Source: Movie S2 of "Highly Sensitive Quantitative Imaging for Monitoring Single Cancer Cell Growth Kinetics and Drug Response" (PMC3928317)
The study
The authors use spatial light interference microscopy (SLIM), a label-free quantitative phase imaging method, to weigh small clusters of living MCF-7 human breast cancer cells (estrogen receptor positive) over several days in culture, and test what an estrogen and an antiestrogen do to them.

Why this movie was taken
It shows one representative cluster per condition, side by side. Left, Veh: control vehicle. Middle, E2: 10 nM estradiol. Right, E2+ICI: 10 nM estradiol, with 1 µM ICI 182,780 (Faslodex, an estrogen receptor antagonist) added at 10 h. Analysed clusters had 2-3 cells at the start. There is no fluorescent marker: colour gives dry mass density at each pixel, from blue (low) to dark red (high), as on the small colour bar in each panel. Each map is a maximum projection of a 12-slice z-stack (48 µm), taken with a 10x objective. Wells were scanned every 30 min; no clock is printed. Scale bar 50 µm.

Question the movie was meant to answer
How do the size, shape and dry mass density of a cluster change over time in each of the three conditions?

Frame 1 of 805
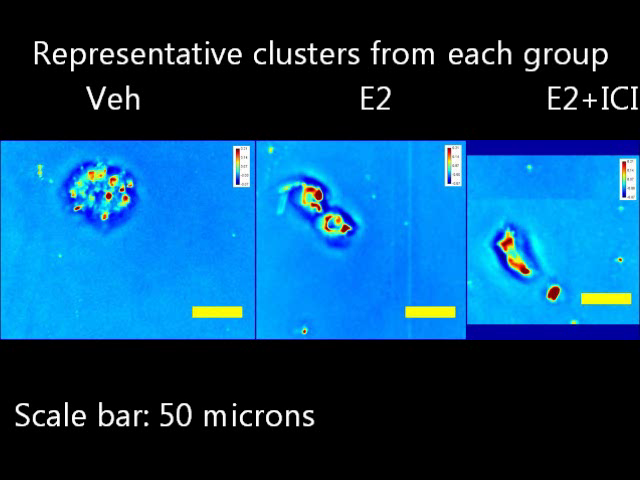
These are MCF-7 breast cancer cells, an epithelial line that stays attached to its neighbours and so grows as colonies. A cell gains dry mass, mostly protein, by making more than it breaks down or loses, and it divides after roughly doubling. In this line, estradiol binds estrogen receptor alpha, which switches on genes such as MYC and cyclin D1 that drive biosynthesis and entry into S phase. ICI 182,780 blocks the receptor and promotes its degradation. The experiment asks whether estradiol speeds mass gain, and whether ICI can halt it once under way.

All three clusters are still small. The vehicle cells form a flat, rounded island about 60 µm across, their mass scattered in many dense spots, perhaps nucleoli, vesicles or lipid droplets. The estradiol cluster is two touching cells, each with dense patches around a lighter interior; a thin extension beside one may be a protrusion. The third cluster is compact and elongated, with a separate very dense body nearby, either a rounded cell or a dead remnant. ICI has not yet been added, so this cluster has seen only estradiol, and these differences probably reflect starting variation. The low-density rims are phase halos, not thin cytoplasm.

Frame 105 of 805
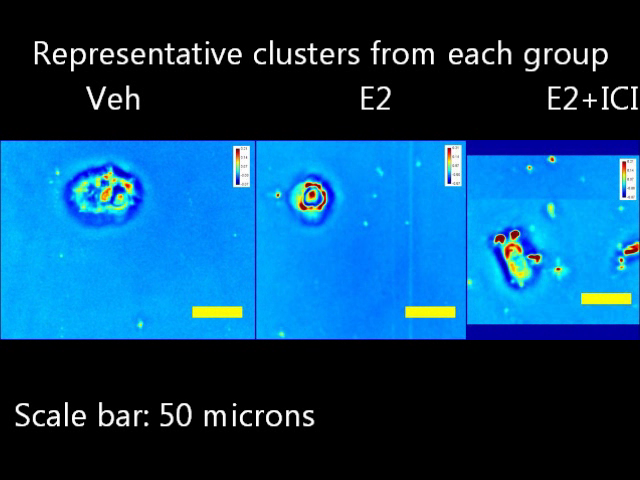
The estradiol cells draw together rather than spread. The pair stays distinct for about 5 h, then fuses and by about 8 h is one compact, round body. E-cadherin adhesion and cortical actomyosin tension probably pull the cells into a mound, perhaps one over the other, though loss of one cell can't be excluded. The shrunken footprint therefore doesn't show mass loss. The thin, bent strand beside one cell swings to a new angle and is gone by about 4.5 h, so it was probably attached debris, not a protrusion. The below-background gap inside the dense ring is probably a phase error in a thick, rounded object, not an empty lumen.

The vehicle island keeps roughly its area but becomes oval, its dense spots giving way to more continuous bands as cells rearrange. The third cluster repeatedly remodels and ends with very dense lobes around a lighter body, possibly blebs, rounded cells or attached debris. Its earlier satellite soon disappears, favouring a loosely attached body. The maps advance evenly and scans were 30 min apart, so this interval spans about 12 h and ICI arrives near 10 h. The dense lobes appear hours before that, and no abrupt change follows it. No division is clear.

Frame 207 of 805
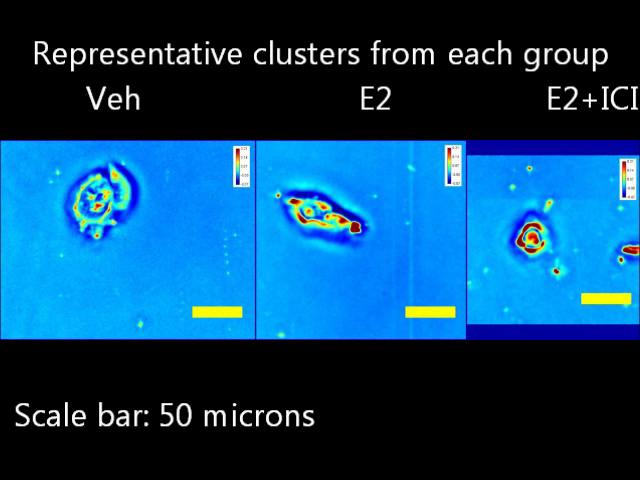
The estradiol cluster reverses its compaction. Its cells hold the tight mound for roughly the first two-fifths of the interval, then loosen it, spread and stretch into a spindle about 75 µm long with a very dense tip. Renewed substrate adhesion and Rac-driven protrusion probably now outweigh cortical tension. The re-spreading supports the earlier view that the small footprint was a change of shape rather than lost mass. At 30 min per scan the mound lasted about 10 h, too long for ordinary mitotic rounding.

The third cluster does the opposite: its lobed, elongated body resolves into two adjoining masses, then within about two hours draws one over the other, briefly trails a pointed process, and becomes one compact ring with a dense core. The dense lobes may have been drawn in or shed. ICI has been present for about 14 h by the end, but the estradiol-only cells rounded up similarly, so this isn't specific evidence of its action.

The vehicle cells stay flatter and less dense, and their footprint grows modestly. They extend a tail that partly withdraws, while one curves as a crescent around its neighbour. No division is clear.

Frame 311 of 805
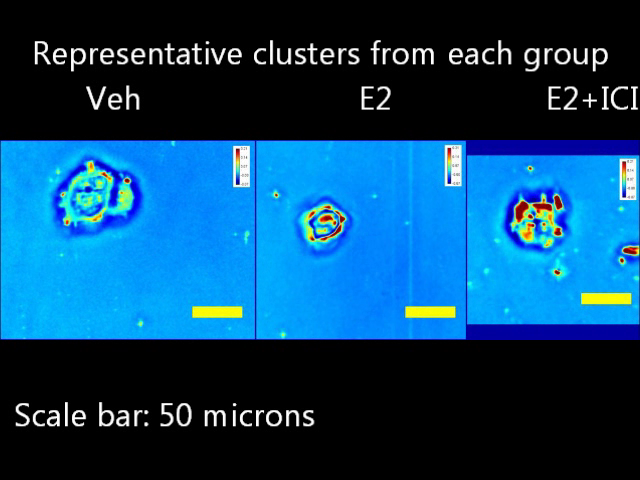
The third cluster reopens from its tight ring into the broader of the two treated clusters and the densest of the three. It first pushes out a dense lobe at one end, stretches into a spindle, then widens over most of the interval into a many-lobed mass about 55 µm across. The returning lobes favour cells having been drawn in rather than shed. Its mapped dry mass ends roughly 40% above that of the loose pair before it rounded up, so growth probably adds to re-spreading; very dense areas are clipped by the scale, so the figure is approximate. No division is clear. ICI has now been present for about 26 h and has not yet visibly stopped this cluster. Antiestrogens arrest MCF-7 cells in G1 (PMC2882356), which would let already committed cells finish their cycle.

The estradiol spindle holds, then shortens within about 2 h and slowly rounds up to about 40 µm. This second compaction suggests alternating adhesion and cortical contraction, not dose-specific shrinkage.

The vehicle cells stay low in density and withdraw their tail. The curved neighbour rounds up and briefly becomes a ring about 20 µm across with a dense core, then relaxes into a lobe beside the main mass. Mitotic rounding would look like this, but no daughter pair is resolved.

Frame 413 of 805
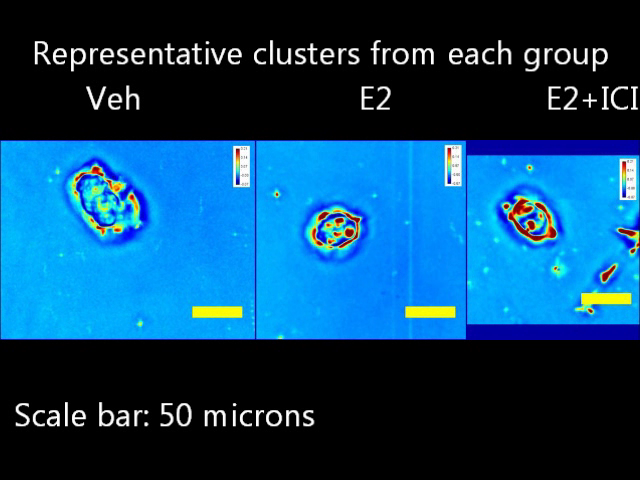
The estradiol cluster now enlarges without spreading out: it stays rounded and rimmed but widens from about 40 to 50 µm, and several dense foci fill its interior. Mapped mass rises only slightly, perhaps 15%, so slow mass gain is the likeliest explanation, as expected if estrogen receptor signalling is driving biosynthesis. The foci could be nuclei, nucleoli or overlapping cells; no division can be followed.

The E2+ICI cluster holds its broad, lobed form for nearly half the interval, then draws in its lobes and closes into a dense-rimmed oval with two cores. Its mapped mass stays nearly level while the footprint shrinks, so the width was largely spreading, but the mass gained earlier is kept and is no longer increasing. That pause, some 26 to 38 h after ICI, fits receptor blockade; compaction itself recurs in both treated clusters and doesn't report it. Nearby, a long process reaches in from outside the field, then leaves a dense elongated body, perhaps a migrating cell or a pinched-off fragment.

The vehicle cells draw the side lobe back in. For about 5 h they also hold out a low-density, ruffled process, which probably explores the substrate before it withdraws, and they elongate into an oval with a denser rim, probably thickening as they pack together.

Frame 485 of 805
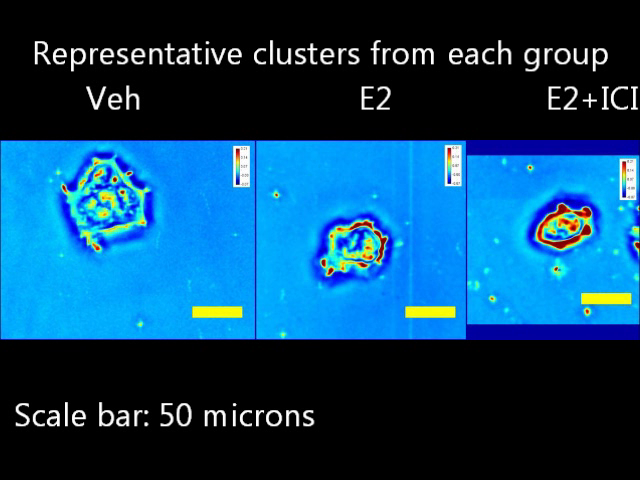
The vehicle and estradiol cells spread on their substrate, while the E2+ICI cluster stays compact. The vehicle island first rounds up from its oval, then flattens into a many-cornered sheet roughly 80-90 µm across. Its sharp corners are probably adhesion sites that hold the edge under tension, and its dense rim breaks into thin edges and scattered foci. Spreading explains much of this; growth may contribute.

The estradiol cluster stretches into a spindle with a dense tip, then widens to about 60 µm, its interior becoming lighter on one side. This repeats its earlier cycle of rounding and re-spreading, so area alone can't confirm the mass gain I inferred.

The E2+ICI cells tighten into a ring about 40 µm wide, push out short lobes and relax into a dense oval, shifting sideways with little net enlargement. That fits restrained growth but doesn't prove it. Their momentary near-disappearance is an imaging lapse. The neighbouring elongated body is soon gone, so it was mobile or loosely attached.

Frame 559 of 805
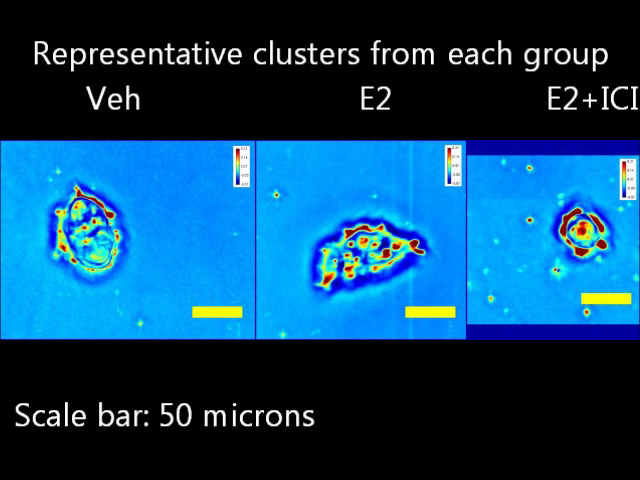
The estradiol cluster becomes the longest and, by mapped dry mass, the heaviest of the three, passing the E2+ICI cluster in the second half of the interval; the vehicle island covers a similar area but is much thinner. The estradiol cluster polarises early, pulling out a dense, pointed tip that persists at one end while the opposite end stays broad and anchored. It then fills out behind the tip to about 110 µm long, with many more dense foci. Spreading alone should thin the cells, so a wider, still dense body and a mass gain of roughly 40% strengthen the growth reading I had qualified. The extra foci may reflect more cells, but no division can be followed.

The E2+ICI cells put out lobes, then withdraw them into a ring about 45 µm wide with one dense core. Receptor blockade fits this lack of enlargement, though thick rounded cells are poorly measured by phase. A small dense particle appears beside them late and stays, perhaps a shed bleb or settled debris.

The vehicle cells briefly extend a pointed protrusion, retract it and contract into an oval about 85 µm long, with rounded compartments that are probably individual cells. Their earlier broad sheet was therefore largely reversible spreading.

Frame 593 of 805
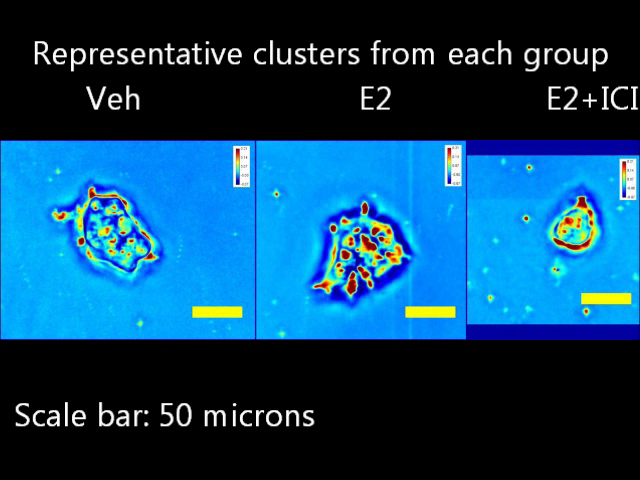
The estradiol cluster changes from a polarised wedge to a broad, multi-cornered colony, and probably keeps gaining mass as it does so. Its pointed tip thins and withdraws by about two-thirds of the interval, while the body broadens across its former long axis from roughly 70 to 90 µm. Other corners then push out, so traction is probably now shared among several adhesion sites. Dense foci grow larger and more numerous as the footprint widens, which supports growth over simple spreading. They could be nucleoli, thick cell bodies or overlaps, so they cannot be counted as cells.

The E2+ICI cells resolve their single core into several foci, then relax from a thick-rimmed ring into a teardrop about 45 µm wide with one dense tip. They remodel without enlarging, consistent with receptor blockade limiting growth rather than motility.

The vehicle cells lengthen modestly to about 100 µm and extend a side process ending in a dense knob; their compartments gain foci, so slow growth is possible.

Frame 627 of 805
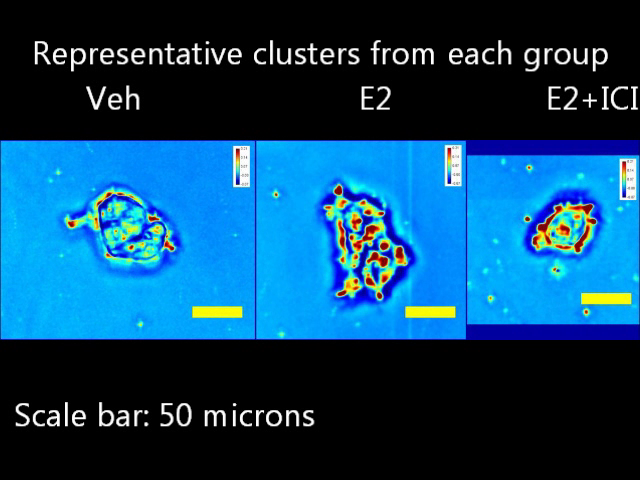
The estradiol cluster redistributes its adhesions and lengthens along a new axis, holding its lead in size. One trailing corner is withdrawn early, and the colony briefly compacts. It then pushes out at opposite ends to about 115 µm long by 85-90 µm wide. Its foci merge into large, rounded masses about midway, then break into a finer network, so they probably reflect cells thickening and flattening as they rearrange; that argues against reading each increase as growth. Dense material nevertheless fills the lengthened footprint, consistent with sustained estrogen-driven mass gain.

The vehicle cells sort into two, briefly three, rounded compartments, then repack into an oval about 80 µm across with fainter foci. This weakens my last suggestion of slow growth. Their side process withdraws and re-forms, so it is probably exploratory.

The E2+ICI cells become angular, push out lobes and end as a spiky ring about 65 by 50 µm. They have widened modestly, but protrusion explains much of that. A dense body appears nearby only briefly, probably drifting debris or a loose cell.

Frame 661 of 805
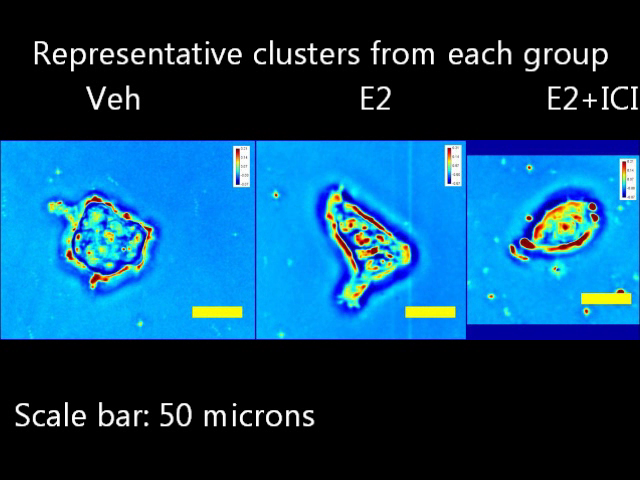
The estradiol colony pulls itself into a taut triangle. It draws in its ragged margin while its two ends stay anchored about 120 µm apart, and the edge between them straightens and then bows inward, as expected when contractile actomyosin pulls between fixed adhesions. The large foci persist until late, then shrink to finer ones beside smooth, dense edges. The reduced footprint is therefore probably contraction rather than mass loss, and the colony remains large.

The vehicle cells push out short processes, then around midway a rounded lobe about 25 µm across, which is absorbed again as they settle into a polygon about 85 µm wide. The lobe could be a cell rounding or climbing out; no daughter pair appears.

The E2+ICI cells throw out several small dense bodies, mostly along one side, then close into a smooth oval about 70 by 45 µm with similar bodies at both ends. These may be blebs or shed fragments, so some cell damage is possible, but the main body stays intact, and its denser interior makes wholesale death unlikely.

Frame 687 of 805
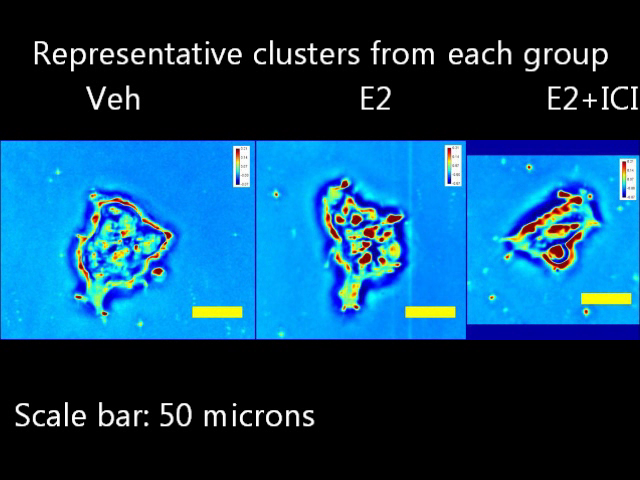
The E2+ICI cells abandon their smooth oval and spread, so receptor blockade still leaves adhesion and motility intact. They first draw out one end into a dense, tapered process, then late and quickly open into an angular body about 95 by 75 µm with thin processes at that end. Most dense end bodies are gone, and were probably absorbed or flattened, which weakens my suggestion of damage. One dense, rounded mass about 30 µm across now bulges from the side; it could be a cell rounding for mitosis, climbing out or dying, and no daughters are seen. The wider footprint is partly spreading, but mapped mass is roughly 60% above its level when the cluster last lay flat, over 40 h earlier, so growth has been slowed rather than stopped.

The estradiol colony keeps its taut triangle until late, then its straight edge buckles and its point blunts into several corners, probably as tension is redistributed among new adhesions. Its large, dense foci return, so the earlier contraction entailed no obvious mass loss.

The vehicle cells shorten their side process, put out a broad new tail and widen to nearly 100 µm, while a dense body, a loose cell or debris, comes to lie beside them.

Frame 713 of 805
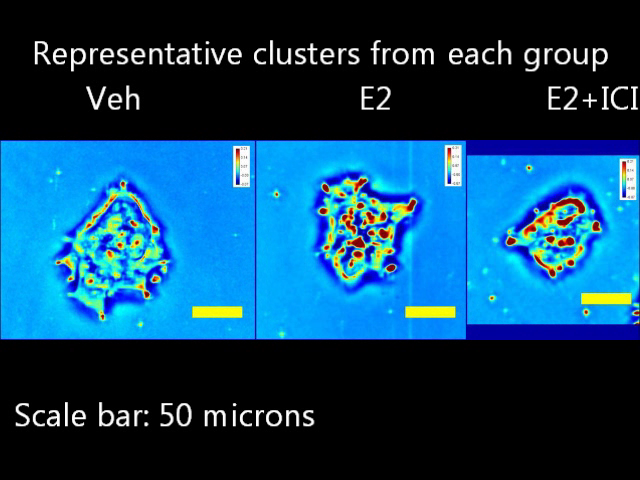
The E2+ICI cells reabsorb the dense side bulge. Its single core first elongates, then about a third of the way through appears as two dense bodies side by side as the bulge flattens into a curved edge; within an hour they fade and the edge later breaks into smaller foci. From rounding to flattening this took about 2 h, so mitosis is a real possibility, but no boundary between daughters is resolved and a thickened cell re-spreading would look similar. Flattening without a detached remnant argues against death. The cluster ends as an oval about 90 by 75 µm, remodelled but hardly larger, which fits restrained growth.

The estradiol colony swaps one anchor for another. A side corner extends early into a dense-tipped arm that persists, and the margin beside it bows inward under probable actomyosin tension. The long tail holds until late, then withdraws quickly, probably as its adhesion releases. Large foci still fill the shorter body, so mass was probably drawn in rather than lost.

The vehicle cells go from straight-edged to pear-shaped, ending about 105 µm wide with one apex and a spiky base. Their foci stay sparser than the estradiol colony's, so spreading explains much of this, with slow growth possible.

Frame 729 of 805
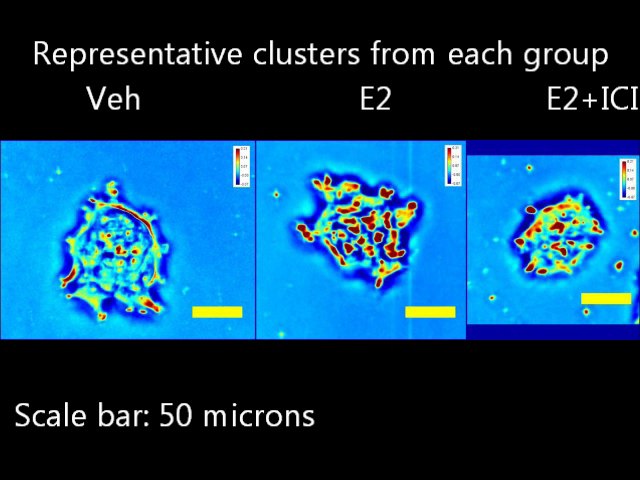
The estradiol colony keeps its dense-tipped arm as an anchor and pushes out the opposite side, widening from about 100 to 125 µm. New corners form early at its base and then on that far side. The inward-bowed margin beside the arm fills in, so cells probably protrude between adhesions until the arm becomes an ordinary corner. Large, dense foci still fill the broader colony, which fits continued estrogen-driven mass gain, although much of this quick widening must be spreading.

The E2+ICI cells hold their tapered tip, then withdraw it late and round up to about 85 by 75 µm. Their thick marginal band breaks into smaller foci, probably as cells rearrange, with no net enlargement. Two dense bodies lie nearby at the end, perhaps loose cells or debris; I can't trace them to this cluster.

The vehicle cells swap their single apex for a broad dome bounded by a dense arc, with thin processes beyond it. Their base arches between spikes, as if under tension, but their footprint barely changes.

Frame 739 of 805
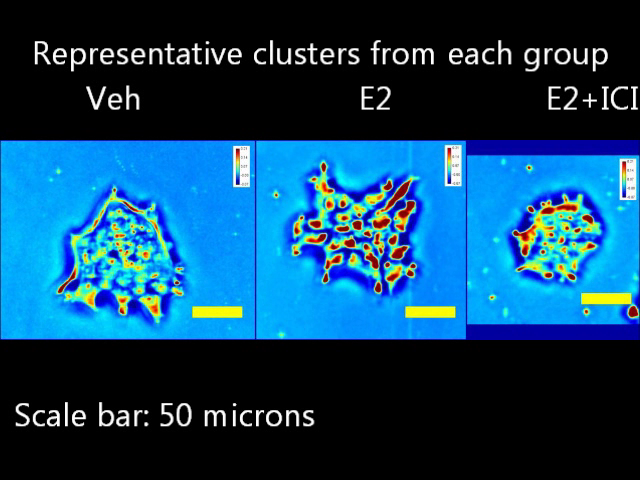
The estradiol colony spreads its pull over more anchors, turning from a broad, blunt shape into a four-cornered star. Its width stays near 125 µm, but opposite corners reach out, lengthening it across that axis from about 115 to 130 µm. The margins between corners bow inward, as expected when actomyosin contracts between fixed adhesions. Late on, a very dense, slender body about 40 µm long lines up along one corner, probably a cell or thick ridge stretched by this tension. Dense foci still fill the colony, so stretching hasn't visibly thinned it, consistent with the accumulated mass inferred earlier.

The vehicle cells draw in the processes beyond their dome and tighten it into a pointed, straight-edged roof, while the base widens from about 110 to 125 µm. Their foci stay fine and sparse, favouring spreading over rapid growth.

The E2+ICI cells rebuild a dense marginal band without enlarging. The nearby loose bodies disappear and another enters at the field's edge, which supports their being separate from the cluster.

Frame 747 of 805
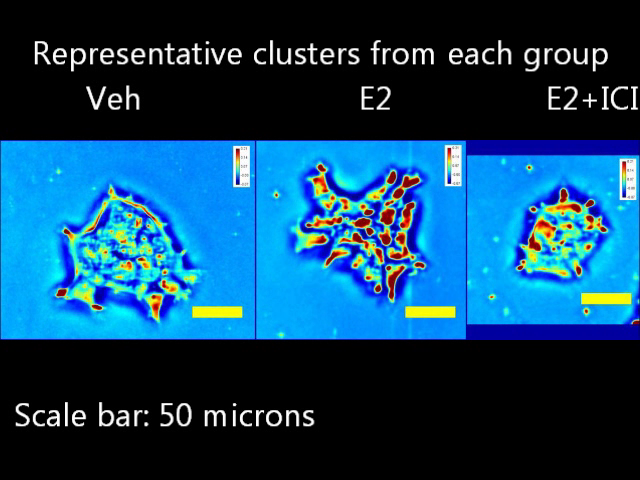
The estradiol colony shifts its pull from the star's flank to an opposing pair of ends. The slender dense body shortens by mid-interval, then becomes two blunt pieces, while a corner at the base draws out into a dense, pointed tail about 35 µm long. The lower flank pulls in and the notch between the upper corners deepens, so actomyosin tension probably now runs between those upper corners and the new tail. The rapid reshaping favours a tension-thickened ridge over a stretched cell; division can't be excluded, but no daughters are resolved. Overall span barely changes, so this is rearrangement, with dense material retained.

The vehicle cells keep their roof but send out a short side process and a thin, low-density extension at the base, reaching about 135 µm wide. Sparse foci still favour spreading.

The E2+ICI cells become angular: a dense corner knob forms, then is reabsorbed or flattened, and another appears at the apex. They remain motile but hardly enlarge, which fits restrained growth.

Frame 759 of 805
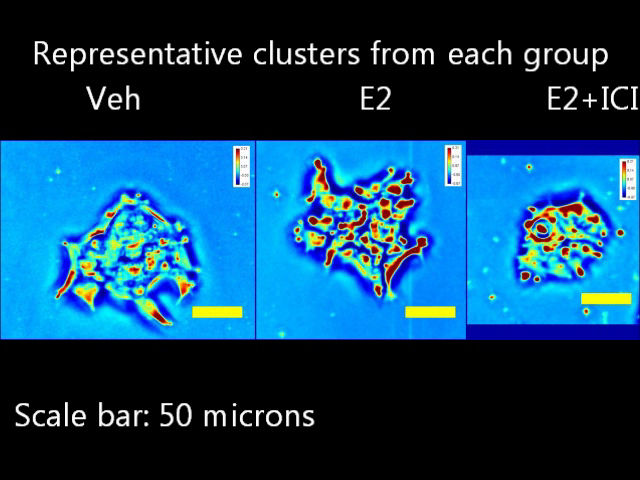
One E2+ICI cell probably rounds up within its colony: where a dense marginal patch lay, a ring about 20 µm across with a dense core appears early, persists and grows denser. Its stepped profile may be a phase error in a thick cell. Mitotic rounding, death or engulfment by a neighbour (entosis, known in MCF-7) could each explain it, and no daughters appear. Since antiestrogens don't stop committed cells, mitosis would not contradict blockade. The colony draws in its apical knob but barely enlarges.

The estradiol colony re-tensions its base. A dense arc forms between its tail and the neighbouring corner, then late straightens into a thick, knob-ended band about 45 µm long as the tail tip thins, so load is probably shifting to that corner. Internal ridges break into rounded foci, with dense material retained and the upper notch partly refilled.

The vehicle cells withdraw their low-density extension, swing a dense-tipped process sideways and loosen their taut roof, with little net spreading.

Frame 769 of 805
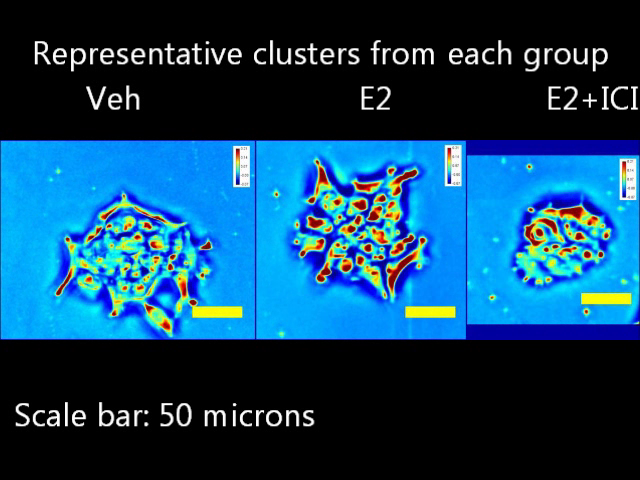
The E2+ICI cell that looked rounded loosens without visibly dividing. Its very dense core dims around mid-interval inside a stretched, thick-walled oval, then half an hour later a dense core is back, now in a ring opened out into a crescent on one side. Such rapid, reversible change favours a living cell whose thickness is shifting over death, which I had left open; mitosis and entosis aren't excluded. The colony also draws in its basal knobs and becomes smoothly rounded, still about 95 by 85 µm, so it is remodelling with no clear growth.

The estradiol colony shifts tension to its upper edge. Foci there give way to a dense, curved band, and one upper corner draws out into a thick arm. At the base, a second dense ridge forms alongside the existing band, probably sharing its load. Overall span barely changes and dense material is retained.

The vehicle cells tighten their roof again, so its loosening was transient. Their dense-tipped basal process opens into a spindle about 40 µm long with a lighter interior, probably a cell body moving outward while still attached.

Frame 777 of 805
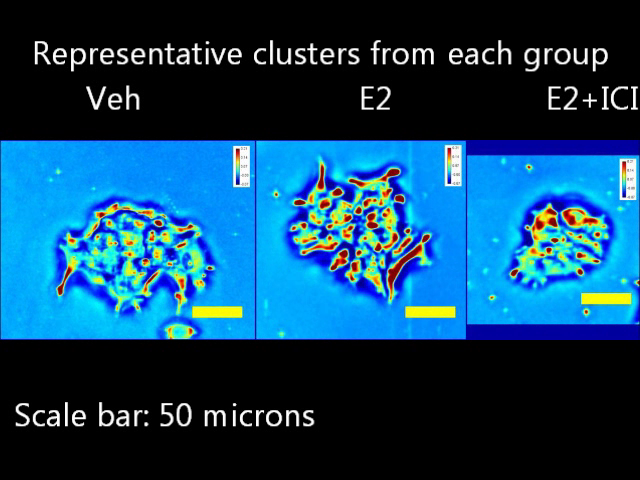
A cell at the base of the vehicle colony lets go. The spindle I took to be still attached is, by early in the interval, a separate ring with a dense centre at the field's edge, then an oval with dense ends. Loss of adhesion and recoil probably rounded it before it began to re-spread; it may instead have been a passing cell that only touched the colony. The colony's pointed roof then relaxes into a low, wavy dome, so tension along that edge has probably fallen.

The estradiol colony keeps its load-bearing basal bands, while one upper corner thins to a spike and the other becomes a knob-ended bar. Its lower flank gathers into elongated ridges as cells rearrange; overall span hardly changes.

The formerly rounded E2+ICI cell quickly loses its ring, supporting re-spreading, while the marginal band beside it forms a new dense ring. Local thickening therefore recurs. A basal knob extends, but the colony barely enlarges and no daughters can be traced.

